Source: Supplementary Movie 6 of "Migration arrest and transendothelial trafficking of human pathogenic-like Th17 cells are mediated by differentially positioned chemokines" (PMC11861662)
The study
The authors sort CD4+ T cells from the blood of healthy donors by their chemokine receptors CCR6 and CCR2, perfuse them through flow chambers lined with human umbilical vein endothelial cells (HUVECs), and test how chemokine signals affect their interactions with the endothelium.

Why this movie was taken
It is the control for a pertussis toxin experiment (the toxin blocks Gi/o proteins, which carry chemokine receptor signals). The T cells here are the memory CCR6-negative, CCR2-negative subgroup, without toxin. The HUVEC layer was activated with TNF-α for 18–20 h. Single greyscale panel, DIC optics, 20× objective, no fluorescent marker. T cells are perfused at 37 °C at a shear stress of 0.75 dyne/cm² for 4 min, then 3 dyne/cm² for 16 min. Images were acquired at four per second; this file has 99 frames, about 12 s apart by the printed clock, from 0 to about 20 min. Scale bar 50 µm. The flow direction is not stated.

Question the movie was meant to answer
How do untreated T cells of this subgroup behave on the activated endothelial layer under flow, for comparison with toxin-treated cells?

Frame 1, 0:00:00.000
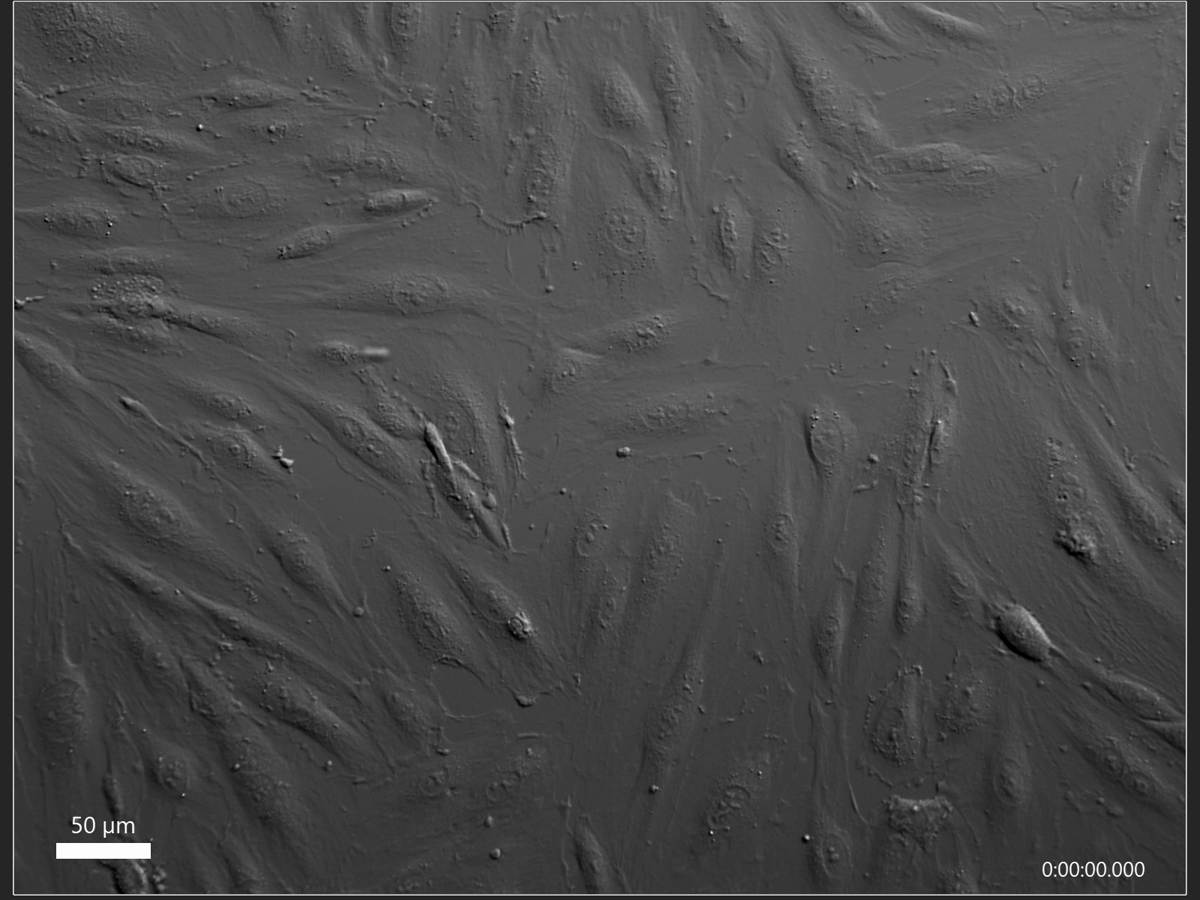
The endothelium is a TNF-α-activated HUVEC monolayer, still almost free of T cells. DIC turns differences in optical path into relief, so the endothelial nuclei, nucleoli and granular cytoplasm stand out, while the spread margins between them are nearly smooth. Many cells are elongated in local, swirling groups, a shape that TNF-α is known to promote in HUVECs. A few rounded or ridge-like cells are probably retracting, dividing or dying.

From other work, TNF-α makes endothelium display E-selectin, VCAM-1 and ICAM-1 and present chemokines. Selectins, and also VCAM-1, let a flowing T cell tether and roll. Chemokine receptors signalling through Gi then activate the integrins LFA-1 and VLA-4, the cell arrests, and it may flatten, crawl and pass through the layer. None of these molecules is labelled here; only T cell behaviour can report on them. With Gi signalling intact, this run shows how far CCR6-negative, CCR2-negative memory cells get, the baseline for the toxin.

At time zero no T cell is clearly arrested. One short blurred streak beside an endothelial nucleus is probably a T cell carried past during the exposure; if so, it lies along the flow axis, and perfusion at the low, capture-favouring shear has begun.

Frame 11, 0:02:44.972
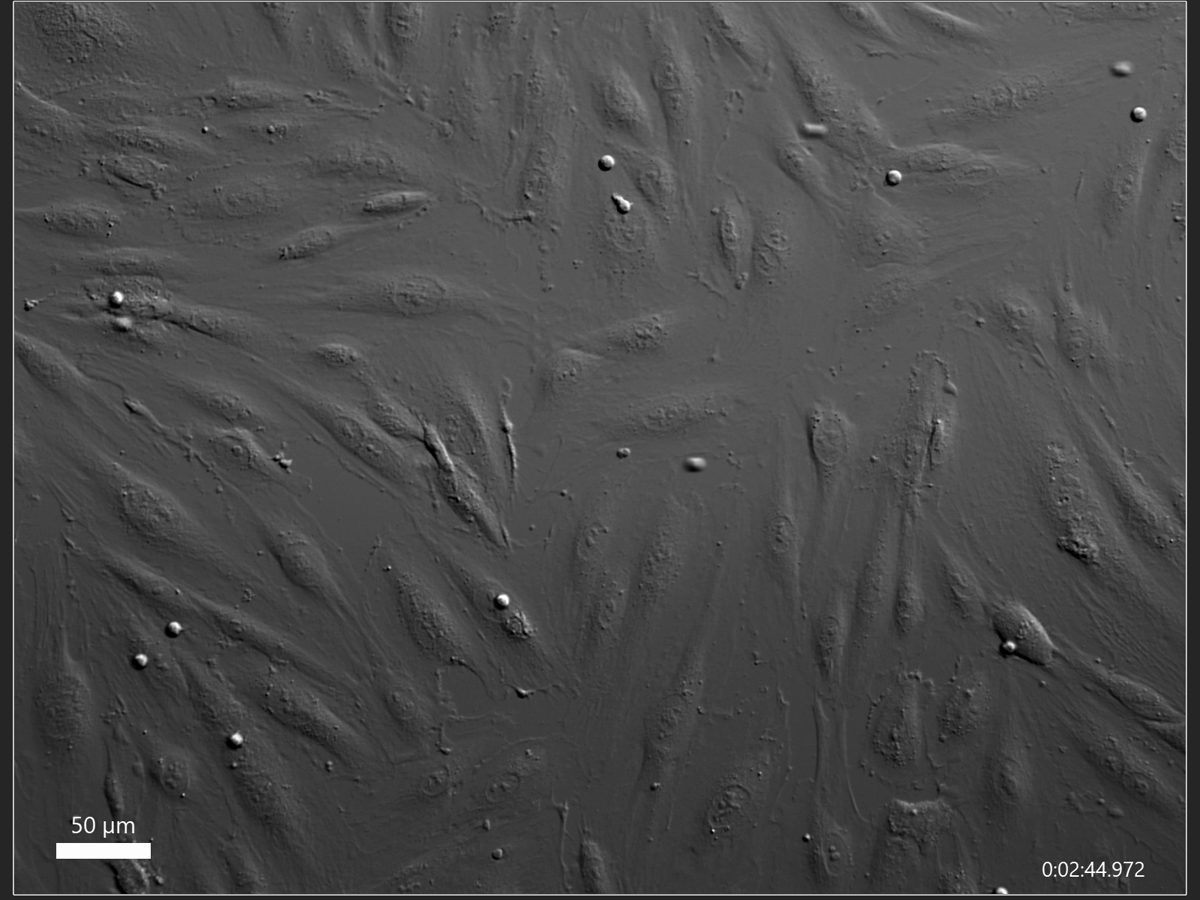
The activated endothelium is now capturing T cells from the low-shear stream. One or two cells had attached by 0:33, and about ten sharply resolved, mostly round cells lie on the monolayer now. Streaked or smeared cells share the axis of the first streak, supporting its reading as a passing T cell; shorter smears probably mark slower, braked cells.

Attachment is uneven. One cell has stayed put since 0:33, implying firm adhesion, whereas two present at 1:22 had left their places by 1:39. Capture includes visible braking: one round cell slips about 30 µm between 2:12 and 2:28, but only about 12 µm in the next 17 s, as if its bonds were accumulating. Others, including one beside a granular endothelial cell, creep roughly 5–15 µm over half a minute to two minutes. All move the same way along the streak axis. That shared direction probably marks downstream and suggests slow rolling or slipping on selectin or VCAM-1 bonds rather than self-directed crawling.

One early arrester has just become irregular and elongated, perhaps beginning to polarise as chemokine signals engage its integrins. Most remain round, and the endothelium itself is little changed.

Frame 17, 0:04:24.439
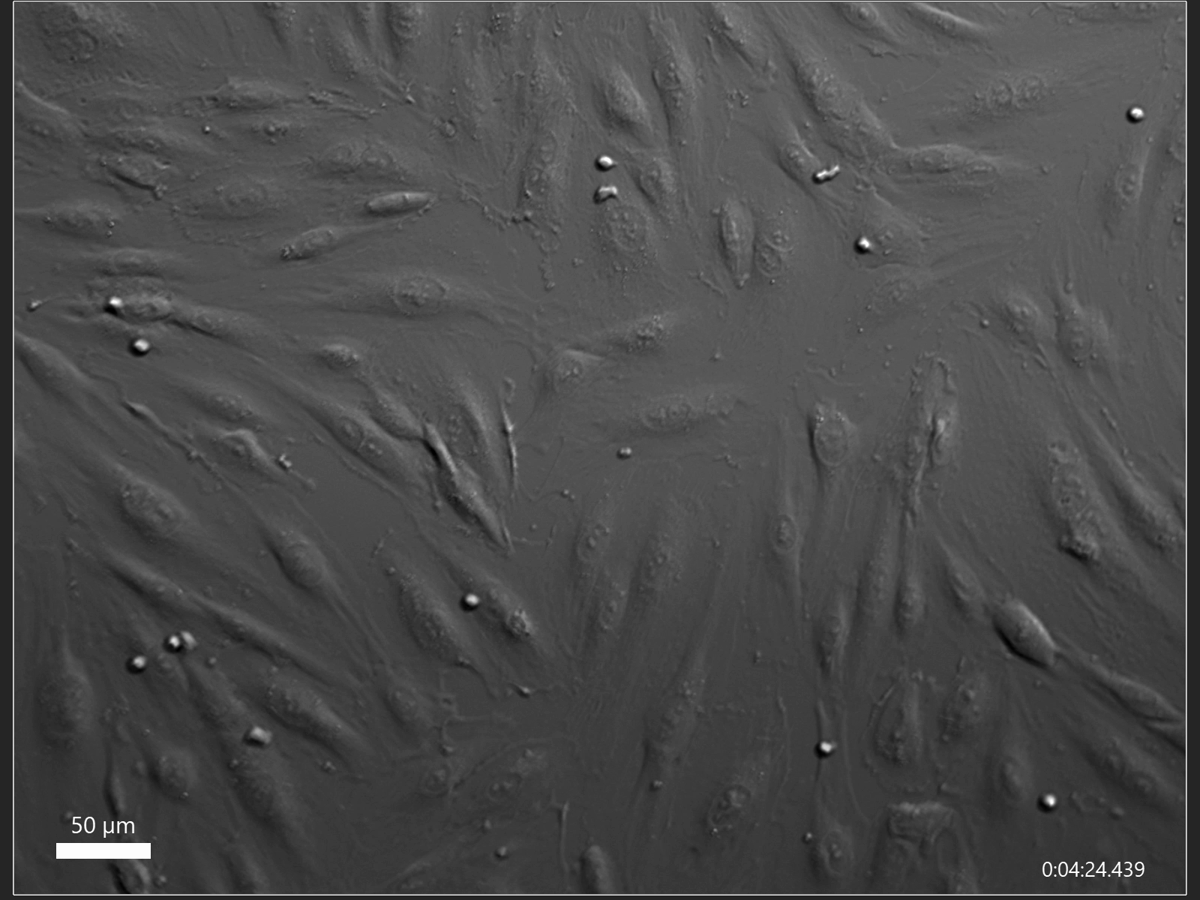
Firm adhesion is now being tested: by the protocol, shear rose fourfold at 4:00, and most captured T cells hold. About fourteen remain. Losses include a round cell on the raised, rounded endothelial cell, present at 3:50 but gone by 4:07, as if its bonds were too weak for the added drag. Before the step, capture continued: one cell travelled about 25 µm between 3:17 and 3:34, then stopped, and another lodged against an adherent T cell.

Several holders are changing from round to irregular, consistent with integrin-anchored spreading and polarisation. One flattened and moved about 12 µm opposite to the presumed downstream direction. Flow cannot push it that way, so it is probably crawling by actin-driven protrusion on ICAM-1 or VCAM-1. Another elongated while travelling roughly 35 µm downstream, where crawling and drag are harder to separate. A still-round cell slid about 17 µm the same way, more like slow rolling or slipping. The endothelium's softer relief at 4:24 is defocus.

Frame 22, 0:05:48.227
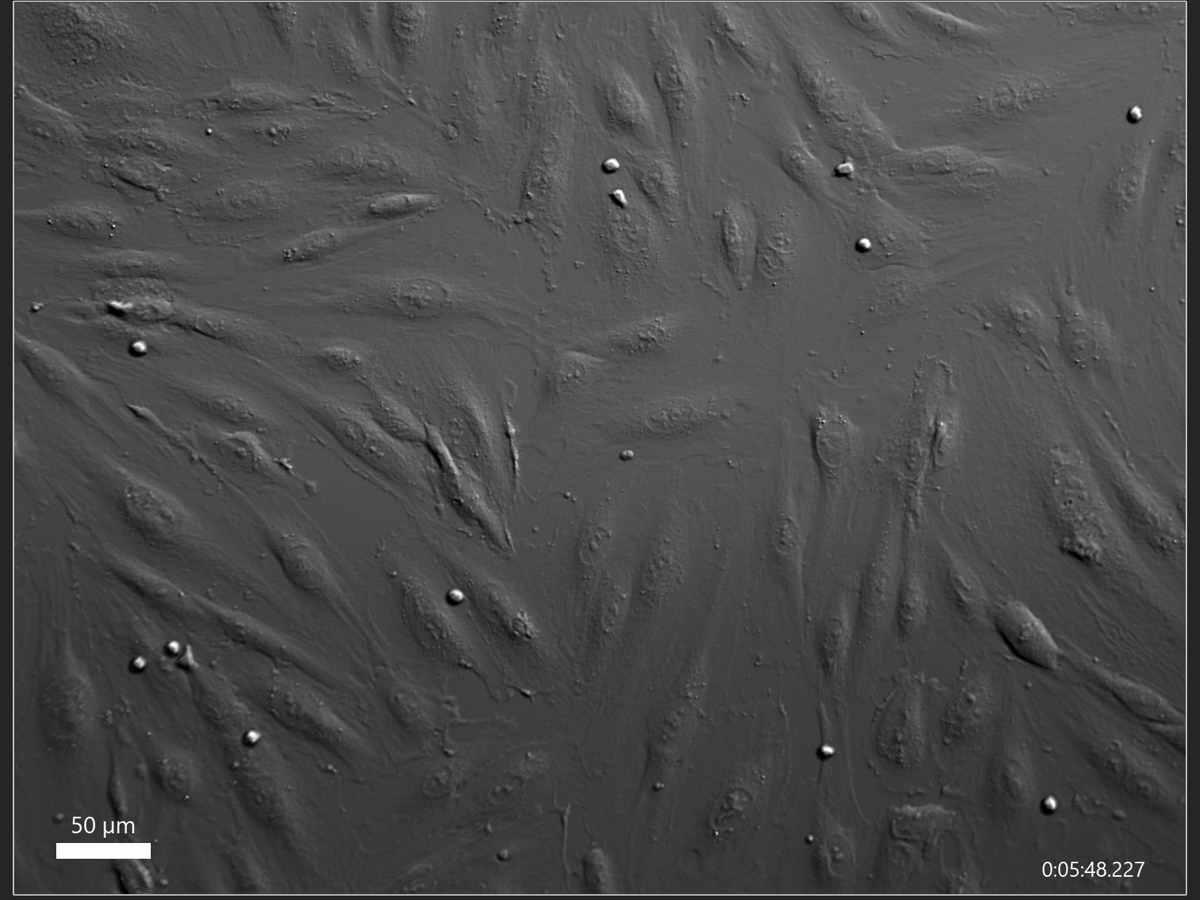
The captured T cells have passed from being tested by shear to working under it. About fourteen remain attached, with no clear loss or gain over 84 s. Their bonds now withstand the higher drag, probably through activated integrins. The lack of new arrests fits the known difficulty of capture at higher shear, though fewer cells may also be arriving.

The arrested cells are diverging. Several stay round and fixed, while others remodel. The T cell lodged against a round neighbour flattens, extends changing protrusions and shifts about 9 µm around it. Another, beside an endothelial nucleus, spreads and loses relief, so it is probably thinner; passage through the endothelium is not shown.

Two irregular cells advance about 6–10 µm one way while a round cell moves about 10 µm nearly the opposite way. Flow cannot drive both, so at least some of this motion is probably active crawling. Spreading is reversible: one irregular cell has rounded up without detaching.

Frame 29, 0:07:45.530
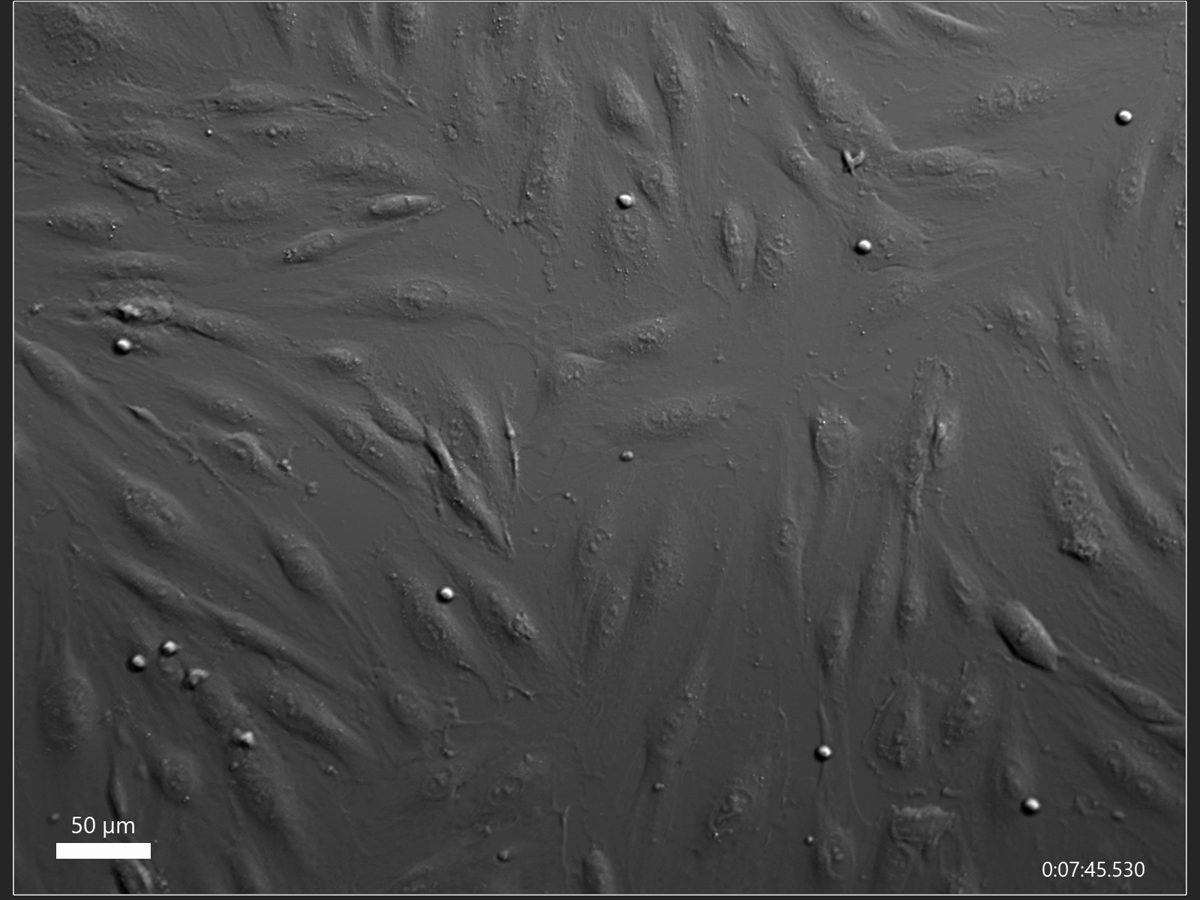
The adherent T cells are sorting into firmly held, creeping and spreading cells, and thirteen of the fourteen survive two more minutes at high shear. The lost cell stayed round and slipped about 20 µm from its neighbour by 6:38. By 7:12 it had left its place, and a single round cell lay about 155 µm downstream on nearly the same line, gone by 7:28. That is probably the same cell, now rolling at about 9 µm/s: its holding bonds seem to have failed abruptly after slow slipping, leaving only short-lived ones. Several other round cells crept 4–10 µm the same way, more like drag-driven slipping than independent crawling.

Four cells now look flattened or irregular. One beside an endothelial nucleus has become a low-relief, forked cell, probably with branching protrusions; another, on a granular endothelial cell, has lost relief. The T cell once lodged against a neighbour crawled about 12 µm away. A fourth has just begun to deform. Passage beneath the endothelium remains unproven.

Contact with new cells has not stopped entirely, but none arrests. A round cell seen at 6:38 was probably the one at the downstream edge of the field 17 s later, so it too was rolling. Unless integrins engage quickly, contacts at this shear are probably brief.

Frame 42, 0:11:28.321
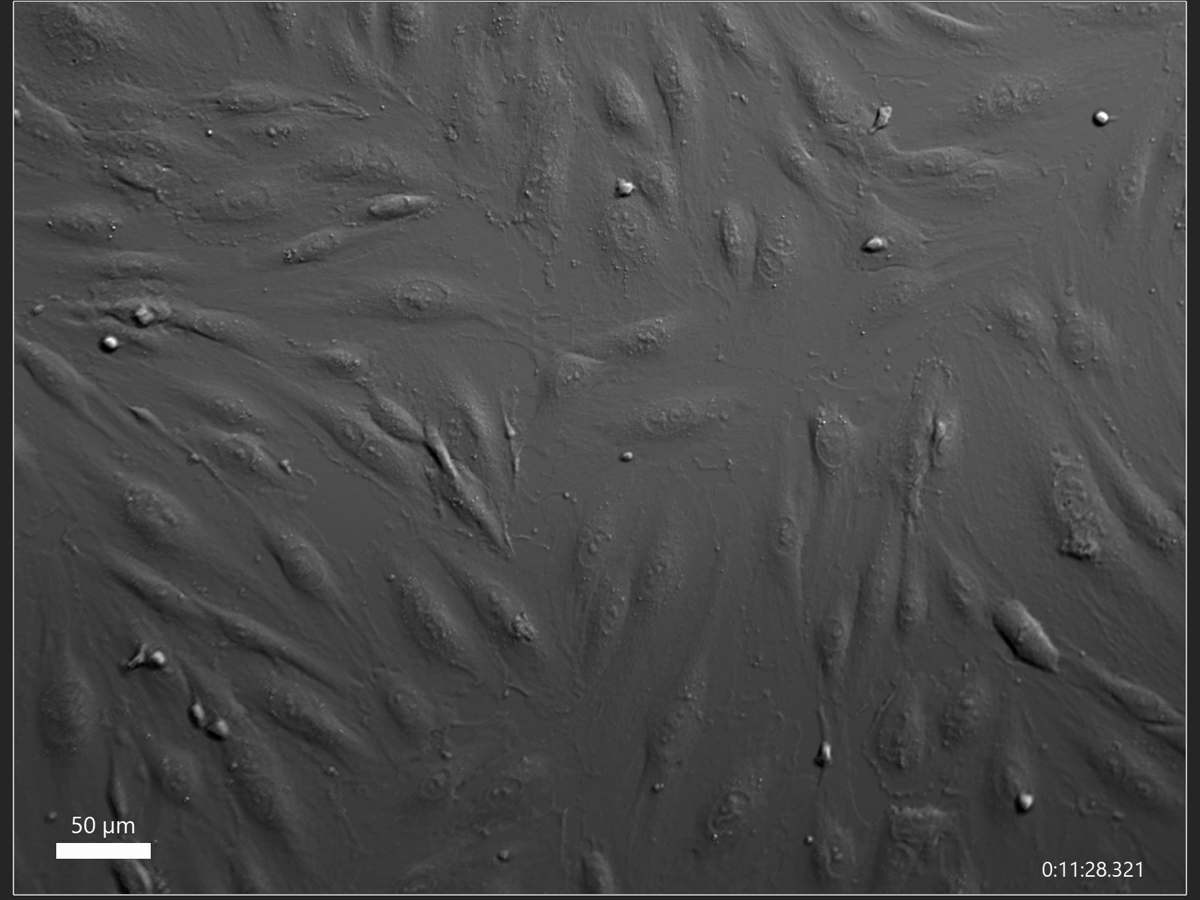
The surviving T cells are shifting from simply holding on to polarising and crawling, as expected if intact Gi signalling keeps integrins and actin active. Twelve of the thirteen remain; most are now elongated or irregular, and only a few are still round.

The lost cell shows the alternative. It stayed round and slipped about 50 µm between 7:45 and 10:19 and another 12 µm by 10:37, then covered about 135 µm in the next 17 s, roughly 8 µm/s, and was gone by 11:11. As in the earlier loss, slow slipping gave way suddenly to rolling, as if its last firm bonds had failed. Other round cells slipped 6–12 µm the same way, strengthening that direction as downstream.

Against it, the forked cell beside an endothelial nucleus moved about 27 µm upstream and across, and the one on the granular endothelial cell about 8 µm upstream, so both are probably crawling. The latter regained strong relief between about 9:11 and 10:02 and then thinned again, so its thinning is reversible spreading rather than lasting passage beneath the endothelium. A nearby cell, round until about 10:20, elongated and edged upstream. Two pairs of T cells drew together by crawling, while one partner rounded up again without detaching.

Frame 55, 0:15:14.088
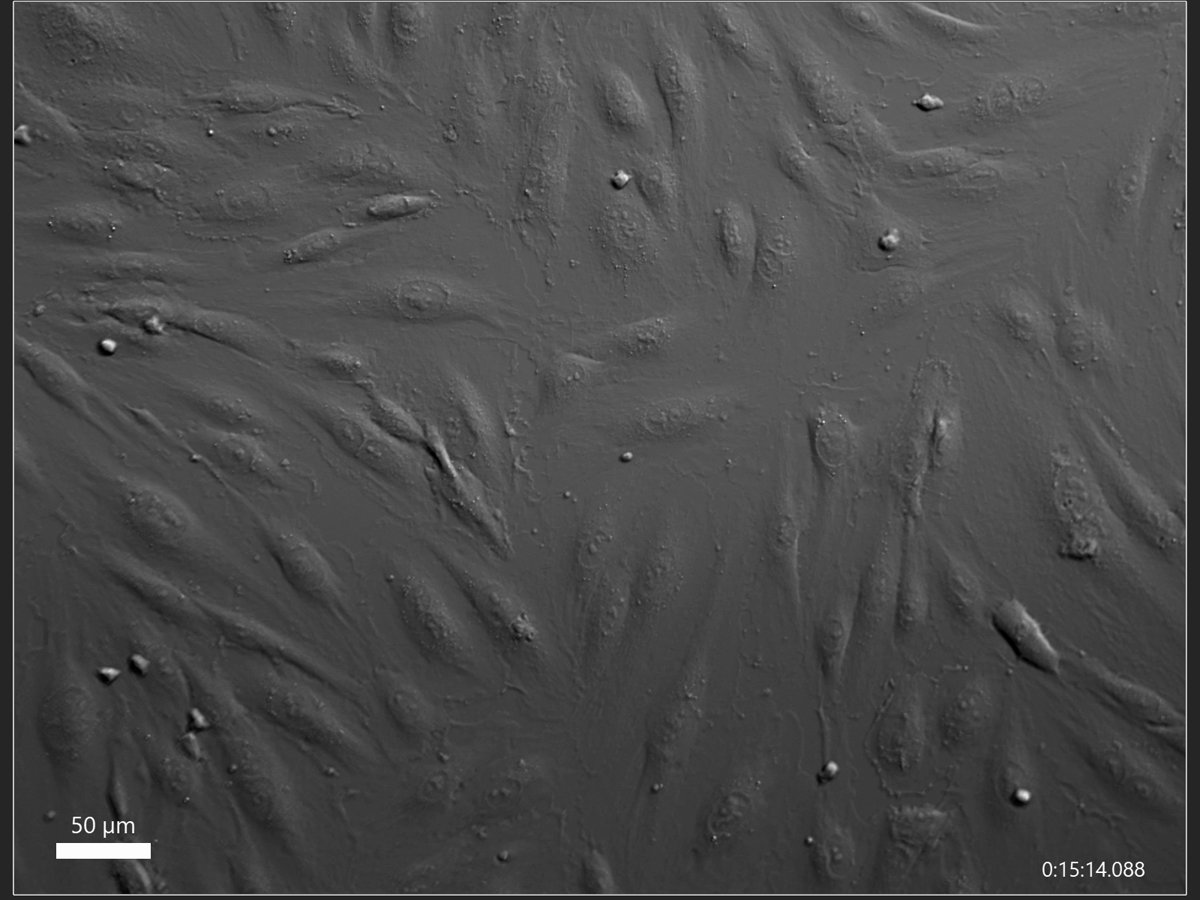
The adherent population is now mostly stable and crawling, with integrin attachment probably strong enough to resist drag while actin moves the cells. Eleven of the twelve T cells remain. The lost one repeated the earlier pattern: it stayed round, slipped about 14 µm downstream by 12:55, then covered about 80 µm in 17 s to lie beside the most motile T cell at 13:12, and was gone by 13:29. Its neighbour kept crawling. Rounding alone does not predict loss, though: two other round cells barely moved. Another T cell moved into view from the downstream edge, so it probably crawled in against the flow and is not a new capture.

The formerly forked cell gives the strongest evidence of self-propulsion, advancing about 25 µm, mainly upstream, while changing shape. Another polarised cell, farther across the flow, edged about 8 µm the same way. One T cell pair separated as both partners moved downstream, where drag may help. The other pair pivoted around each other through roughly a quarter turn or more while staying close. One of these partners began to lose relief in the last minute, by flattening or perhaps by starting to enter the layer. Net travel stays modest, and passage through the endothelium is still not shown.

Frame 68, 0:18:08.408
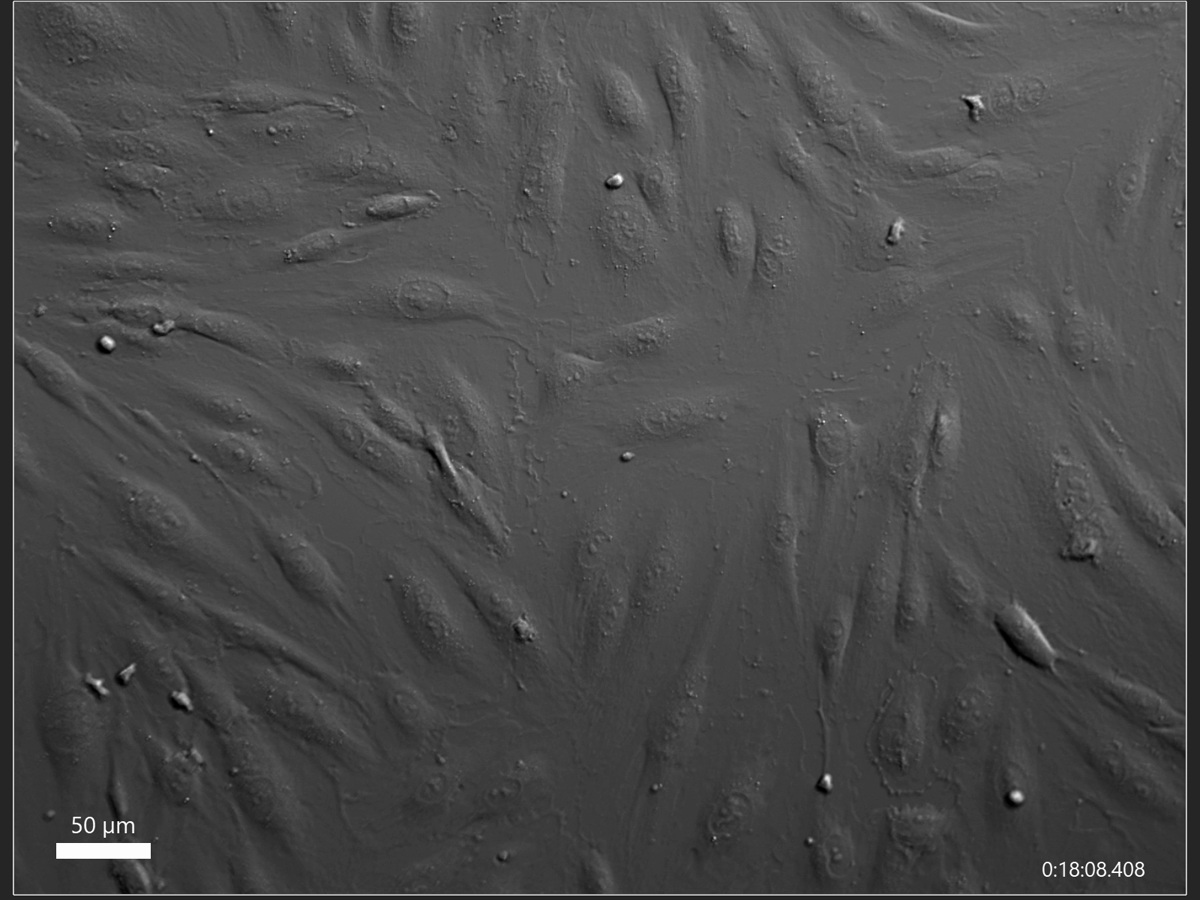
The attached T cells now mostly reshape and crawl rather than detach, and one is probably crossing the endothelium. All eleven established cells remain, and no new cell arrests. The cell at the field's edge has almost moved out of view, so it is not a clear detachment.

The pivoting pair has separated. One partner moves about 13 µm away and keeps its relief. The other becomes a smooth rod of low relief by 16:04, then over the last half-minute a still flatter body with small projections over a granular endothelial cell, with about half its earlier relief. In this laboratory's assay such stepwise darkening under flow is scored as transmigration, and confocal imaging confirmed T cells under the monolayer [PMC5869018]. Passage beneath the endothelium is therefore likely. DIC does not show depth, and another T cell's earlier thinning reversed, so it is not certain.

The most motile cell travels about 23 µm, mainly upstream, stretching out with a narrow extension before becoming three-branched. It slows in the second half, perhaps because competing protrusions pull it in different directions. Two neighbours extend arms while shifting about 7–9 µm downstream. By contrast, a few compact, rounded cells move only a few micrometres, so firm adhesion need not bring polarised crawling.

